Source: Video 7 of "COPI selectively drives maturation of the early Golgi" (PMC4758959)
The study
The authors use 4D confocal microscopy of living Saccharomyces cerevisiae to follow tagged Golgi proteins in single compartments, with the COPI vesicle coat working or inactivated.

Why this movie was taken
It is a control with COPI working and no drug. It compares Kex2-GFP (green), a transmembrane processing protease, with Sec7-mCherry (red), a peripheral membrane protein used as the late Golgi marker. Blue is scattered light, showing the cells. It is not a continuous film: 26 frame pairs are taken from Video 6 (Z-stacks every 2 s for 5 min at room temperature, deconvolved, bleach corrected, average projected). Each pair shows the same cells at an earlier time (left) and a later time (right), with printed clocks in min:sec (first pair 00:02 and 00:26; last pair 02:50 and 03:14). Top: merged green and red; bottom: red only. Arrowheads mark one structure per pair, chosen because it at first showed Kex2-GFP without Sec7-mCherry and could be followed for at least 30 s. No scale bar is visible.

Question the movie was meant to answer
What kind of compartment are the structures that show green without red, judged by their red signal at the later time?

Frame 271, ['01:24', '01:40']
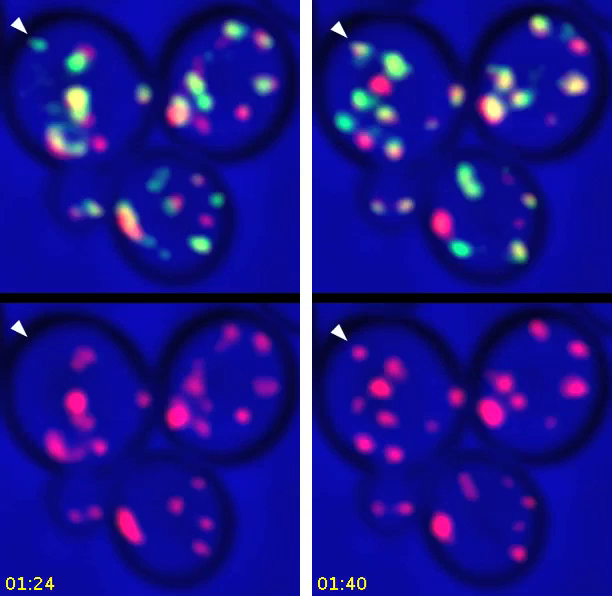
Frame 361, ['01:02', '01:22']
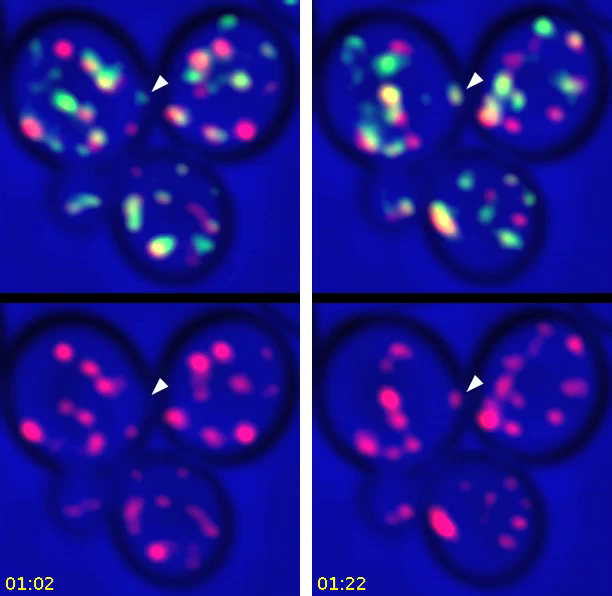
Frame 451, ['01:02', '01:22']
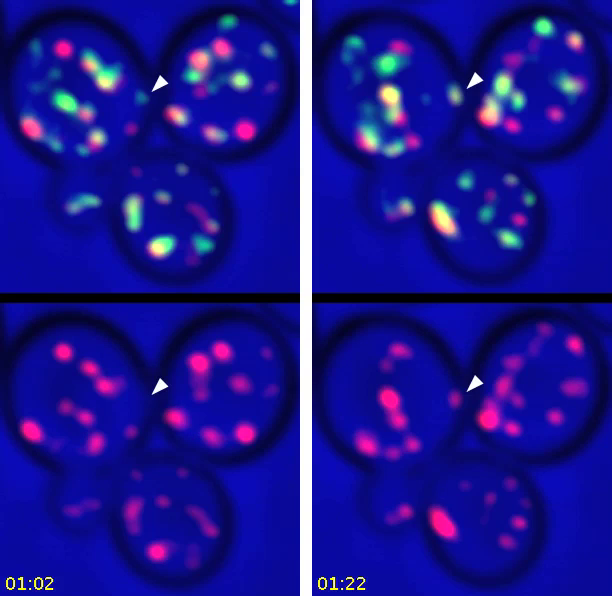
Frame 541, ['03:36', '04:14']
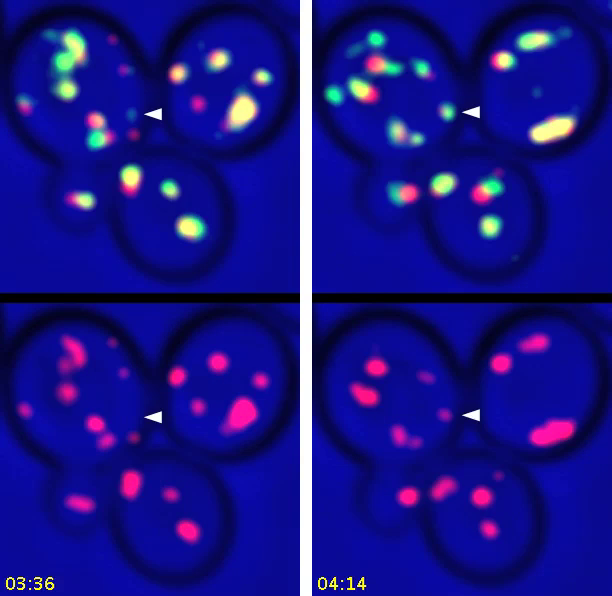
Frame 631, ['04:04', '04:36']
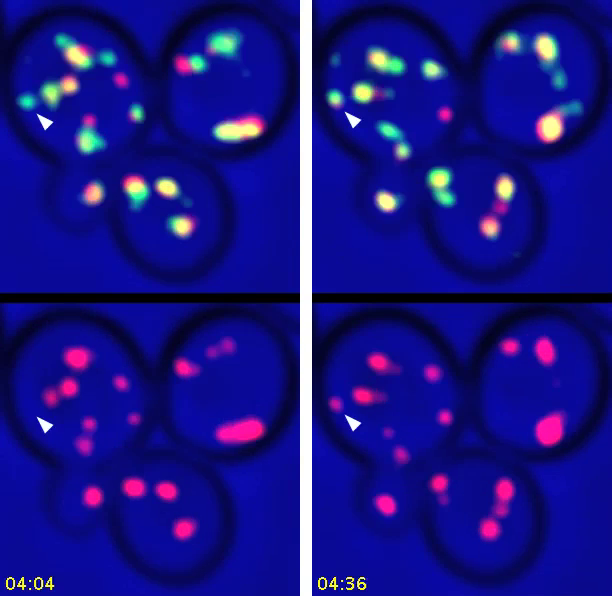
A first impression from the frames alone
A large terminal late-Golgi cisterna unravels into an arc and loses most of its Sec7 within about 8 seconds. Seen: the cisterna is compact and almost purely Sec7 at 01:40, has a Sec7 extension at 01:42, is a long curved, weaker arc at 01:44, and leaves a smaller spot with a faint separate Sec7 patch at 01:48. The stretched form spans more than one volume, so movement during a single Z-stack does not readily explain all of it. Elsewhere old cisternae mostly dim in place. Inference: large terminal cisternae may end by tubulation or fragmentation into Sec7-bearing carriers, not only by Sec7 falling off a static membrane. The touching Kex2 compartment gains modest Sec7 by 01:48, so some Sec7 membrane could also pass there.

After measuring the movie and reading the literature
A late Golgi body stretches, splits and fades
In one yeast cell, a large late-Golgi body that had appeared when two bodies came together was drawn into an arc for about six seconds, separated into a bright spot and a faint patch, and lost over half of its Sec7 label; such break-up at the end of a late Golgi body is already described in yeast.

Untested first: without raw Z-slices or a carrier marker, neither fusion, nor fission, nor release of carriers can be shown. This is one event in one cell of one recording (1 of 3 fading large Sec7 bodies that I inspected closely formed a long arc).

The event itself is real. A late Golgi cisterna in yeast ends when Sec7 leaves it. Video 7 samples this end in pieces, but Video 6 has every 2-s volume. The body is compact at 100 s, two linked lobes at 102 s, an arc at 104 s, a dimmer streak at 106 s, and a spot with a faint separate patch at 108 s. Integrated Sec7 falls 53% in 8 s in a fixed region and about 59% when clipping is allowed for. Whole-cell red drops only 12% and largely recovers.

The history changes the reading. At 78 s there were two bright bodies, 115 and 52 units; at 80 s one of 169. The 'single large cisterna' was a recent fusion or tight pairing, close to the reader's own refuting condition. Against a simple undoing of that pairing, the final pieces are about 49 and 9 units, and the body looked single at 94-100 s.

Arc and loss are not clearly linked. The two isolated cisternae that the authors quantified lose Sec7 about as fast in their last windows, though less so in earlier ones. A body in the upper-right cell falls from 100 to 31 units in 6 s with no arc, but it overlaps a Kex2 body and does break into a dim patch. One upper-left body stretched at 26-30 s and rounded up again. Whether Sec7 fell before the arc is uncertain: the fit says so (162 to 132-140), the fixed region hardly does (119 to 112-113).

I favour stretching and separation of a recently joined pair during ordinary Sec7 loss (55%). Fragmentation into carriers (25%) and smear from movement during the 20-24-slice stack (15%) remain. Transfer to the touching Kex2 body is weak, since other Kex2 bodies there also gain red.

Fig 11A prints the arc at 01:44 without comment; Fig 11 supplement 1 does not address it, nor do the text passages found. The general idea is published: Sec7 compartments can fragment while Sec7 dissipates (PMC9671497), and TGN cisternae are concluded to disappear by fragmentation (PMC6703704). What is left is one example of an arc in a recently joined body.

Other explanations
1. Terminal fragmentation of one (fused) cisterna into Sec7-bearing tubules or carriers, the reader's idea. About 25%. FOR: arc and faint patch at 108 s; the upper-right body becomes a broad lobed patch within one volume at 24 s; published descriptions. AGAINST: no separate small carriers are resolved; the patch is about 9 of 140 units; published Sec7 mostly dissipates around fragmentation. A carrier marker is the missing test. It overlaps with the favoured reading.
2. Movement during the Z-stack drawn out by projection and deconvolution. About 15%. FOR: 20-24 slices over 2 s; neighbouring Kex2 strands shift at 102-106 s; movement in z can change the sampled signal. AGAINST: three successive volumes show a connected, evolving form and the lower level persists. Raw slices are the missing test.
3. Sec7 membrane handed to the touching Kex2 compartment. Under 5%. FOR: red 16 to 129 at 108 s. AGAINST: overlap blur, back to 86 at 110 s; other Kex2 bodies in the cell also rise (98 to 144 and then 188 in one); the authors report Sec7 gain in all 26 followed Kex2 bodies.
4. Bleaching, focus or clipping. Under 2%: whole-cell red falls 12% and largely recovers in 2 s; clipping hides loss.

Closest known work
Nearest: PMC9671497 (opened at passages): endogenous Sec7-mNeonGreen 'occasionally appears to fragment into small compartments or vesicles, most Sec7 appears to dissipate around the time of fragmentation', with an example in its Fig 1 supplement 1 (figure itself not viewed). Same organism, protein and ending. Left as different here: the body had just formed from two, and it passed through a long arc (1 event).
PMC6703704 (opened at passages): clathrin on the TGN breaks into tubules and dots while Sec7 volume falls; concludes that TGN cisternae disappear by fragmentation into carriers. Cites McDonold and Fromme 2014 for Sec7 compartments disintegrating into smaller structures.
PMC4182139 (McDonold and Fromme 2014): tried, not in the open collection; known only through that citation.
PMC5047698 (opened at passages): tubular connections between yeast cisternae mentioned, citing Matsuura-Tokita 2006.
PMC6504898 and PMC10361720 (opened at passages): fenestrated or tubular TGN and its zones; no matching event in the passages returned.

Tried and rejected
Is the loss unusually fast? Not shown: the last 8-s windows of 2 of 2 isolated cisternae and 1 large body without a long arc are as fast. Do arcs mark terminal large bodies? 13 of 516 Sec7-dominated regions had aspect above 2.2 and length above 38 px, and 3 of the 13 are this event; of the others viewed, most looked like dim bodies or touching chains and one as reversible stretching. An automatic track list (output truncated) fails where green overlaps and was used only to pick cases to view. Scaling with size cannot be tested with one clear arc.

